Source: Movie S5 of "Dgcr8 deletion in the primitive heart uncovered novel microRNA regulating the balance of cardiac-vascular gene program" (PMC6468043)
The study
The authors delete Dgcr8, a gene needed to process microRNAs, in Mesp1-lineage cardiovascular progenitors of mouse embryos (Mesp1-Cre; floxed Dgcr8, called cKO). They study the heart cells and add single microRNAs back to them in culture.

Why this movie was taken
It belongs to the add-back experiment. E9.5 cKO hearts were dissociated into very small clusters, plated on Matrigel, and transfected about 24 h later with a miR-1 mimic, a microRNA already known from earlier work in heart muscle. Calcium imaging was done 48 h after transfection. Green is Fluo-4 AM, a dye that brightens when cytosolic calcium rises. Single panel, widefield fluorescence, 20× objective, recorded at 100 ms per frame; the printed clock runs from 0 to 33.28 s. The label reads "Fluo4 CM cKO_miR-1 E9.5" (CM, cardiomyocyte). The length of the yellow scale bar is not stated. The movie number is inferred from file order.

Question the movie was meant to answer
How does the calcium signal in cKO heart cells given miR-1 behave over time, in rhythm, size and duration?

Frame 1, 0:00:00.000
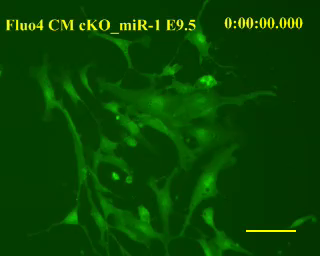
These are cells from an E9.5 mouse heart, spread on Matrigel after losing Dgcr8, the partner of Drosha that cuts primary microRNA transcripts. Without it they make almost no canonical microRNAs, but the miR-1 mimic needs no such processing and can load directly into Argonaute, so the experiment asks what this one microRNA does for calcium handling.

In a normal embryonic cardiomyocyte, depolarisation opens voltage-gated calcium channels, and the entering calcium triggers more release from a still immature sarcoplasmic reticulum. SERCA and the sodium-calcium exchanger then clear it. Gap junctions can carry the beat to neighbours, so coupled cells should brighten together in Fluo-4.

At time zero the cells are attached and have kept the dye, with long processes that touch and form a loose network around a more crowded, flattened patch. Most show moderate signal, strongest around the nucleus, where the cell is probably thickest. Fluo-4 is not ratiometric, so these differences need not mean different calcium levels. A few small, rounded, brighter cells are probably poorly attached or stressed. Shape alone cannot separate cardiomyocytes from other heart cells, and one frame cannot show whether any cell is at rest or mid-transient; only change over time will.

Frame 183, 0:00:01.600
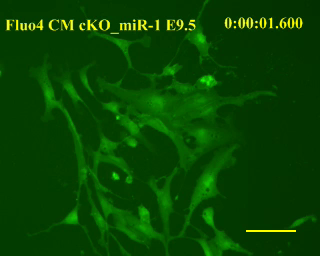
The cells stay quiet until about 1.5 s, then a large group starts to take up calcium. In the last 100 ms Fluo-4 rises about 4 to 8% in the forked cell below the crowded patch, the broad spindle cell beside it, the flattened cells at the patch's lower edge and a fine process with a bright tip. The slender cells at the network edge and the short cells beside the patch stay level, so the rise is selective. No cell visibly shortens.

This helps with the question left open at time zero. Cells caught partway through a transient would have dimmed over 1.5 s, so the steady signal probably reflects resting calcium, with leak and entry balanced by SERCA and the sodium-calcium exchanger.

The small rise could be pacemaker-like entry as the membrane nears threshold, or early release from stores. It began after at least 1.5 s without a beat, while the E9.5 mouse heart in the embryo beats about twice a second (PMC3229565), so firing here is already slower.

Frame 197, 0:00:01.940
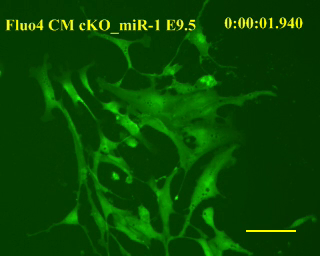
A widespread calcium transient now sweeps the culture in two steps. The large group rises first and gradually: between 1.60 and 1.94 s Fluo-4 climbs to about 18 to 34% above rest in the spindle cell, the forked cell and the flattened lower-edge cells. The wide upper patch cells rise about 16%, and thin links of the upper network brighten too. The short cells beside the patch and the slender network-edge cell follow about 0.2 s later. They jump almost all the way between 1.84 and 1.94 s, about 30% in the short cells and 65% along the slender cell's thin process, where a high membrane-to-volume ratio may let entering calcium build up.

The abrupt jump fits an action potential opening calcium channels, probably amplified by reticulum release. The slower rise could be calcium-channel entry into cells with few stores, or could include IP3-driven release.

The order suggests that excitation passes from the large group to the chain of slender and short cells, probably through gap junctions. The rounded bright cells barely change, and no shortening is evident.

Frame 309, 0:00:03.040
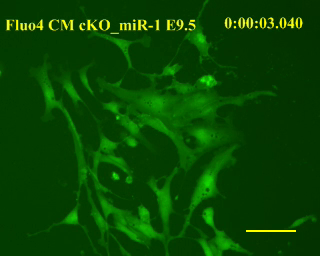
The cells now clear their calcium, at two different speeds. The short cells and the slender network-edge cell peaked by about 2.1 s and lost half their rise within 0.3 to 0.5 s, so they are close to rest. The forked cell, the spindle cell and the flattened lower-edge cells peaked later, near 2.2 s, and are still about half to three-quarters raised, while the fine process and its tip have faded faster than the cell bodies. This fits calcium channels closing while SERCA refills the reticulum and the sodium-calcium exchanger exports the rest. Thin processes probably clear sooner because they hold less calcium per area of membrane.

In one lower-edge cell the central, probably nuclear, region peaks about 0.2 s after its surroundings and takes about three times as long to lose half its rise. Cell thickness alone would not shift the timing, so calcium probably enters and leaves the nucleoplasm with a delay, as measured in rat ventricular myocytes (PMC6373492).

No second transient or clear shortening appears; another onset is needed to measure rhythm.

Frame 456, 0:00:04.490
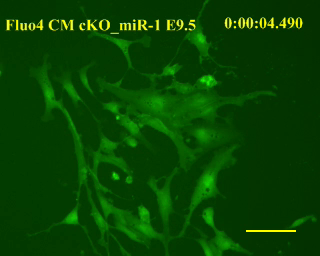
The large group is still clearing calcium slowly, and no second transient begins. Fluo-4 keeps drifting down in the forked cell and the flattened lower-edge cells, with about a tenth to a third of their rise left, most in the spindle cell. The short cells beside the patch are already back at rest, as is the slender cell's thin process. The rounded bright cells dim only about 1%, so bleaching explains little of the fall.

Such a tail probably reflects SERCA and the sodium-calcium exchanger working near resting calcium, where the driving concentration is small, plus calcium leaving buffers and the dye. The central region that had stayed bright in one lower-edge cell also dims, which fits delayed drainage of the nucleus.

Nearly 3 s have passed since the large group began to rise, so the next beat is at least that far away, slower than the embryonic rate. What miR-1 contributes remains unknown without untreated cKO cells.

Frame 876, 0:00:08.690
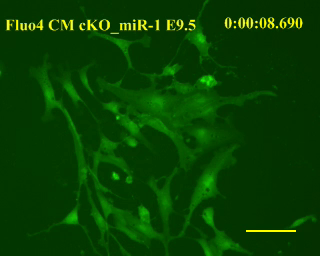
The cells finish their recovery and then rest: none fires a second transient over these 4.2 s. Fluo-4 falls about another 10% in the forked cell, the spindle cell and the flattened patch cells, nearly all of it before about 7 s, and then stays level. The first transient left a tail lasting seconds, so a similar beat here would have left a visible trace. No cell visibly shortens.

About 7 s have now passed since the large group began to rise, so these cells fire far more slowly than the E9.5 heart. Sparse firing could mean that few pacemaker-like cells drive the cluster, or that resting membranes drift only slowly toward threshold; calcium imaging cannot separate these.

The rounded cells that never responded lose about 4% over the same interval, so bleaching or dye leakage accounts for a part of the fade, and continued pumping by SERCA and the exchanger probably for the rest. One event still gives no rhythm.

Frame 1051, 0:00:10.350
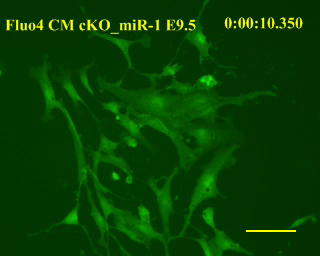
The cells stay at rest for almost all of these 1.7 s, and the large group then just starts to stir. Fluo-4 is level until about 10.25 s in the forked cell, the spindle cell and the flattened patch cells, which suggests that calcium has settled where leak and removal balance. In the last 100 ms it rises about 2 to 3% in those cells and in the tip of the fine process, while the short cells and the slender network-edge cell stay flat. The first transient began with the same selective, gradual rise, so the membranes may be nearing threshold again, although so small a change is provisional.

About 8.7 s have passed since the large group first rose. No local flash or travelling wave shows in any cell during the rest. Overloaded stores often release calcium that way in other cardiomyocytes, so overload is an unlikely reason for the silence, although small sparks would be missed in widefield at this magnification.

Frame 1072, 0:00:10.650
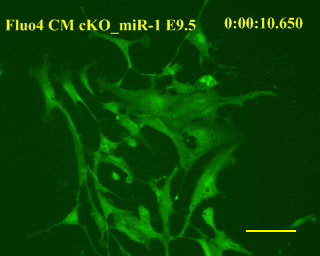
The large group fires again, about 8.8 s after the first beat began. Within 300 ms Fluo-4 climbs to roughly 18 to 34% above rest in the spindle cell, the forked cell and the flattened lower-edge cells, and about 40% at the tip of the fine process. The wide upper patch cells rise about 16% and thin links of the upper network brighten too, while the rounded bright cells barely change. Blank areas between cells stay level, so this is a calcium rise.

The short cells beside the patch and the slender network-edge cell only begin to rise in the last step, about 0.2 s behind, the same order as in the first beat. Excitation therefore probably starts in or near the large group and reaches the chain of slender and short cells later through gap junctions. The gradual rise again suggests slow calcium entry, slow store release, or both.

This interval would mean roughly seven beats per minute, but a third onset is needed to show regularity. No cell visibly shortens.

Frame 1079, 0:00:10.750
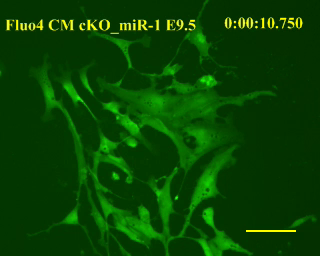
The second beat now reaches the chain of slender and short cells. Within one 100 ms step Fluo-4 jumps in the slender network-edge cell, along its thin process, and in the short, elongated cells beside the crowded patch. They rose just as abruptly in the first beat, again about 0.2 s after the large group, so they look like followers whose membranes fire an all-or-none action potential once enough current arrives.

The large group is still rising: Fluo-4 gains about 6% more in the forked and spindle cells and in the flattened lower-edge cells. The wide upper patch cells have almost stopped rising.

The difference in upstroke between the two groups is consistent. The followers may have more sodium or calcium channels or better-filled stores, or their smaller volume may simply fill faster. The interval is about 8.8 s in both groups, near seven beats per minute. No cell visibly shortens.

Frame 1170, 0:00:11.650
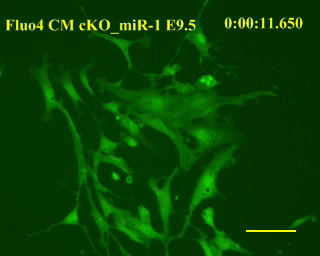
The cells clear their second calcium load, repeating the two speeds of the first beat. Fluo-4 in the slender cell at the network edge, its thin process and the short cells beside the crowded patch lost half its rise within about 0.2 to 0.5 s. The forked cell, the spindle cell and the flattened lower-edge cells peaked near 10.95 s and are still about 60 to 80% raised, while the fine process and its tip have faded sooner. Similar recovery in the same cells suggests a reproducible cycle of calcium entry, release and removal.

The central region of one lower-edge cell again peaks late, near 11.4 s, and outlasts the surrounding cytoplasm, as expected if nuclear calcium follows cytosolic calcium with a delay.

The peak rise in the forked cell matches the first beat, so the long rest neither enlarged nor reduced the load. Rounded bright cells barely change, arguing against bleaching. No shortening is evident.

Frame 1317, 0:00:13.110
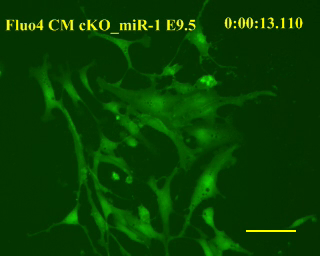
The large group is still clearing its second calcium load, now in the slow tail, and no third upstroke appears by about 2.7 s after it began. Fluo-4 falls gradually in the forked cell, the spindle cell and the flattened lower-edge cells, including the central region that had stayed bright, while the rounded bright cells dim less than 1%. The short cells beside the patch and the slender cell are already back near rest.

The first transient had a similar seconds-long tail, so slow recovery looks like a property of the large group. It probably reflects SERCA and the sodium-calcium exchanger working against little remaining free calcium, with buffers and the dye releasing more as it falls. The fade had stopped before this beat and has now resumed, which favours clearance over bleaching.

No cell visibly shortens, and only a third onset can test whether the interval repeats.

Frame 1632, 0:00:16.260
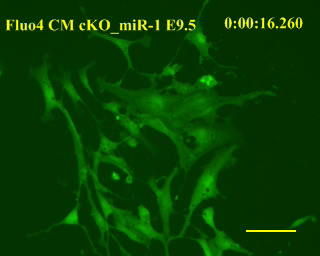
The large group finishes its second recovery and then starts a third transient. Until about 15.8 s Fluo-4 drifts down to rest in the flattened lower-edge cells, the spindle cell and the forked cell, as expected if SERCA and the exchanger are bringing calcium back.

From about 15.9 s the same cells creep upward, and by 16.26 s they stand roughly 6 to 14% above rest, with the tip of the fine process up about 18%. The short cells beside the patch, the slender network-edge cell and the upper network have not risen. The selectivity and the order match the start of both earlier beats, so calcium entry or store release is probably beginning again in the cells that lead.

The large group's interval is about 5.8 s, against 8.8 s before, so firing is uneven, perhaps from a weak pacemaker reaching threshold at variable times. No shortening is evident.

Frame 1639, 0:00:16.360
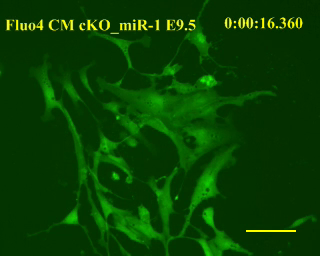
The large group is now firing its third transient. In this 100 ms step Fluo-4 jumps to about 15 to 30% above rest in the spindle cell, the forked cell and the flattened lower-edge cells, and to about 40% at the tip of the fine process. The wide upper patch cells and the thin links of the upper network join in the same step. This is the steepest part of the rise, so the membrane has probably crossed threshold and calcium channels have opened across the coupled cells.

The short cells beside the patch and the slender network-edge cell stay at rest. They lagged the large group in both earlier beats too, so their silence at this moment is expected and does not count against a beat. Whether excitation will cross to them this time is not yet visible.

The rounded bright cells barely change, and no cell visibly shortens.

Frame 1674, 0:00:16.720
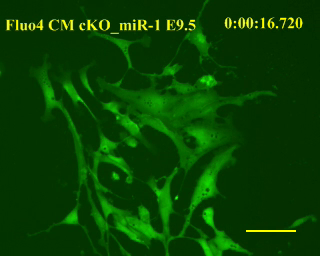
The third beat finally crosses to the chain of slender and short cells. By 16.66 s the large group is at its peak: Fluo-4 is about 28 to 47% above rest in the spindle cell, the forked cell and the flattened lower-edge cells, while the short cells and the slender network-edge cell have only begun to creep up. In the next step both jump, along with the slender cell's thin process.

The followers fire as abruptly as before, but about 0.4 s after the large group instead of about 0.2 s. A longer delay suggests that the link between the groups passes current only marginally, so the followers take longer to reach threshold. The rest before this beat was also shorter, and incomplete recovery of their excitability could add to it.

The followers' intervals are about 8.8 and 6.0 s and the large group's about 8.8 and 5.8 s, so firing is slow and uneven. No shortening is evident.

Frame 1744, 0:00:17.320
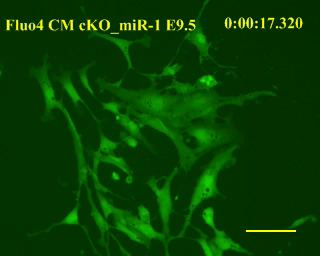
Both groups now clear their third calcium load, with the same time course as before. Fluo-4 in the slender network-edge cell and its thin process peaked near 16.9 s and dropped over the next few tenths of a second, and the short cells beside the crowded patch faded with it. Calcium entry and release therefore outpace removal only briefly there.

The forked cell, the spindle cell and the flattened lower-edge cells are falling more slowly and remain about 60 to 75% raised, while the fine process and its tip fade sooner. The central region of one lower-edge cell again peaks late and fades least.

The peak rise in the forked cell matches the second beat although the rest was about 3 s shorter, so about six seconds is enough to restore the size of its calcium load. No cell clearly shortens.

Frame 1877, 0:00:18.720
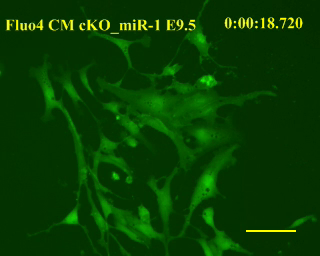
The large group is in the slow tail of its third recovery, and no fourth upstroke appears by about 2.5 s after it began. Fluo-4 fades gradually in the forked cell, the spindle cell and the flattened lower-edge cells, with roughly a fifth to a third of the rise left. The short cells beside the patch and the slender cell are already near rest. The central region that stayed bright in one lower-edge cell now dims too, while the rounded bright cells dim only about 1%, so bleaching is a small part of this.

In the embryo, a heart beating twice a second has only about half a second per cycle, so a tail this long would leave calcium raised when the next beat arrived. Sparse SERCA in an immature reticulum, dye buffering or a cool recording chamber could each slow removal, and this movie cannot separate them from any effect of miR-1.

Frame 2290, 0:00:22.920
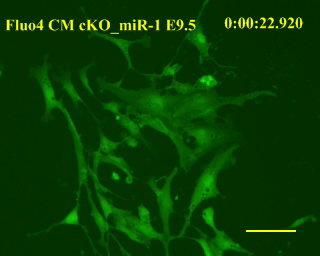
The large group finishes its third recovery, rests, and in the last step starts a fourth beat, about 6.7 s after the third began. Fluo-4 falls slowly in the forked cell, the spindle cell and the flattened lower-edge cells until about 21 s and then stays nearly level, so SERCA and the exchanger have probably brought calcium close to the level set by leak.

Between 22.82 and 22.92 s the same cells rise to about 6 to 13% above rest, and the tip of the fine process, which faded out during recovery, rises about 20%. The short cells beside the patch and the slender network-edge cell stay flat, and so does the upper network. This selective start in the leading cells opened each earlier beat, so the group is probably crossing threshold again.

The large group's intervals are then about 8.8, 5.8 and 6.7 s, slow and uneven. No shortening is evident.

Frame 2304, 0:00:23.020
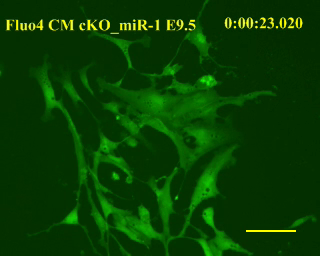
The large group is firing its fourth transient. In this 100 ms step Fluo-4 climbs to about 15 to 30% above rest in the spindle cell, the forked cell and the flattened lower-edge cells, and to about 45% at the tip of the fine process. The wide upper patch cells and the thin links of the upper network rise in the same step, as they did in the third beat. The steep, widespread rise fits the membrane crossing threshold and calcium channels opening through the coupled cells.

The short cells beside the crowded patch and the slender network-edge cell stay at rest. They followed the large group by about 0.2 s in the first two beats and by about 0.4 s in the third, so it is too early to say whether excitation will reach them this time.

The rounded bright cells barely change, and no cell visibly shortens.

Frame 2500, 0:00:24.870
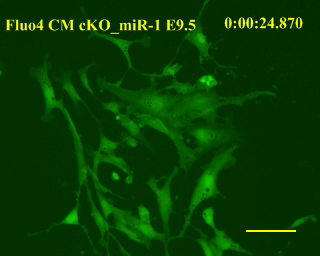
The large group has completed a full fourth beat, but it failed to excite the chain of slender and short cells. Fluo-4 peaks at about 23.3 to 23.4 s in the forked cell, the spindle cell and the flattened lower-edge cells, as high as in the earlier beats, then falls to half in about 1 to 1.5 s. The short cells beside the patch and the slender network-edge cell change by no more than about 3%, against about 30 to 40% in the short cells and more along the slender cell's thin process before.

The delay to these followers had grown from about 0.2 to 0.4 s before this failure. A lengthening delay that ends in a dropped beat is what a marginal link would give, probably too few gap junctions to bring the followers to threshold. Fading excitability in the followers themselves is the alternative.

The central region of one lower-edge cell again outlasts its surroundings, and the fine process dims out of view. The large group's intervals are about 8.8, 5.8 and 6.7 s. No shortening is evident.

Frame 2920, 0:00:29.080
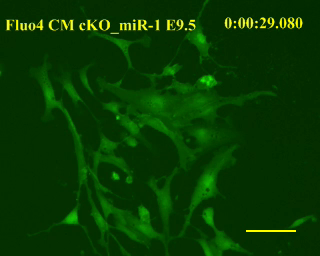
The large group spends these 4.2 s in the slow tail of its fourth recovery and does not fire again. Fluo-4 fades in the forked cell, the broad spindle cell beside it and the flattened cells at the patch's lower edge. Most of the loss comes by about 27 s, with only a slight drift afterward. The rounded bright cells dim about 2%, so clearance explains most of this fall and bleaching a little.

The bright central region of one lower-edge cell keeps dimming until it stands out much less. The nucleoplasm has no pumps of its own, so its calcium probably leaves mainly through nuclear pores to be removed from the cytoplasm.

At the outer edge of the network, a tall cell and a triangular cell that had stayed raised between the last beats also fall, by about 12% and 7%. They may have been holding extra calcium that the repeated beats kept up.

About 6.2 s have passed since the large group's fourth onset, within its earlier intervals. The slender and short cells have been silent for over 12 s. No shortening is evident.

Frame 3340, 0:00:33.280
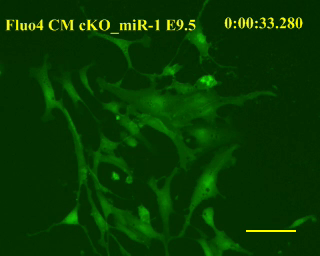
The cells stay at rest to the end of the recording, with no fifth transient. Fluo-4 only drifts down 2 to 4% in the forked cell, the spindle cell, the short cells and the patch's flattened cells, little more than in the rounded cells that never responded. Another beat like the earlier ones would have left a visible tail.

About 10.4 s have now passed since the large group's fourth onset, longer than any earlier interval (about 8.8, 5.8 and 6.7 s), and about 16.6 s since the slender and short cells last fired. A regular pacemaker therefore looks unlikely. Firing is slow and uneven, perhaps because few cells drive it and their membranes reach threshold at variable times, and excitation sometimes fails to spread.

Calcium removal works but is slow, since the large group settles to a low level after each beat. Over 33 s, these cells given miR-1 thus show four transients in the large group, three of which reach the chain of slender and short cells. Whether miR-1 improved this requires comparison with untreated cKO and control cells.

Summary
Heart cells lacking Dgcr8 make few canonical microRNAs, but the miR-1 mimic bypasses that block. In cardiomyocytes, depolarisation opens calcium channels, store release probably amplifies the entry, and SERCA and the sodium-calcium exchanger restore rest.

The cells respond as two linked groups. A large group (the forked and spindle cells, the flattened lower-edge cells, the wide upper patch and, weakly, thin links of the upper network) fires four times, starting at about 1.6, 10.4, 16.2 and 22.9 s. Fluo-4 rises over about half a second in its main cells. A chain of slender network-edge cells and short cells beside the patch follows with an abrupt jump, about 0.2 s later in the first two beats and 0.4 s later in the third, and does not fire in the fourth. Nothing fires again before 33.28 s. Order and delay suggest gap-junction spread across a marginal link.

Rounded bright cells show no clear transient and dim slowly, by about 7 to 18% over the movie, which gives a measure of bleaching. The cells keep their shape and position, with no measurable shortening.

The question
The movie answers how the signal behaves, but not what miR-1 caused. Rhythm: the large group's intervals are about 8.8, 5.8 and 6.7 s, then at least 10.4 s of silence; the chain's are about 8.8 and 6.0 s, then at least 16.6 s. Firing is sparse and uneven. Size: peaks stand about 28 to 48% above rest in the main cells of the large group, 16 to 19% in the wide upper patch, and 63 to 80% along the slender cell's thin process when it fires, and they barely change from beat to beat. These are raw display values, so they do not give calcium concentrations. Duration: the slender and short cells lose half their rise in about 0.2 to 0.5 s; the main cells of the large group take about 0.7 to 1.6 s for half and mostly 1.5 to 3 s for four-fifths.

In the companion movies, one untreated cKO cluster fires every 6 to 19 s, with half recovery in about 1.3 to 2.3 s. One wild-type cluster fires every 2.3 to 2.9 s, with half recovery near 0.5 s, and one cKO cluster given miR-541 pulses about once a second and moves visibly. The miR-1 cells therefore resemble untreated cKO cells in rhythm, recover perhaps a little faster, and are far from wild type or miR-541. With one cluster each, no effect of miR-1 is established; replicates and a control mimic are needed.

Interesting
First, the delay to the slender and short cells grew and the fourth beat was then dropped. This could be failing conduction through few gap junctions, or fading excitability of those cells. Confidence is high for the pattern and moderate for conduction. Connexin staining, dye transfer, a voltage dye and pacing of the large group would test it.

Second, the large group begins with a small, slow rise, up to a few tenths of a second before its steep phase, in every beat. It could be pacemaker-like entry or early IP3-driven store release. Confidence is high for the rise and low for its source. Blocking calcium channels, ryanodine receptors or IP3 receptors in turn would separate these.

Third, one lower-edge cell's central, probably nuclear, region peaks about 0.2 to 0.6 s after the nearby cytoplasm and takes about three times as long to lose half its rise, in all four beats. Nuclear calcium also lags and decays slowly in rat ventricular myocytes (PMC6373492), and here it might prolong signals to gene regulation. Confidence is high for the timing and moderate for the nucleus, which is unmarked. Confocal imaging with nucleus-targeted and cytosolic calcium sensors would settle it.

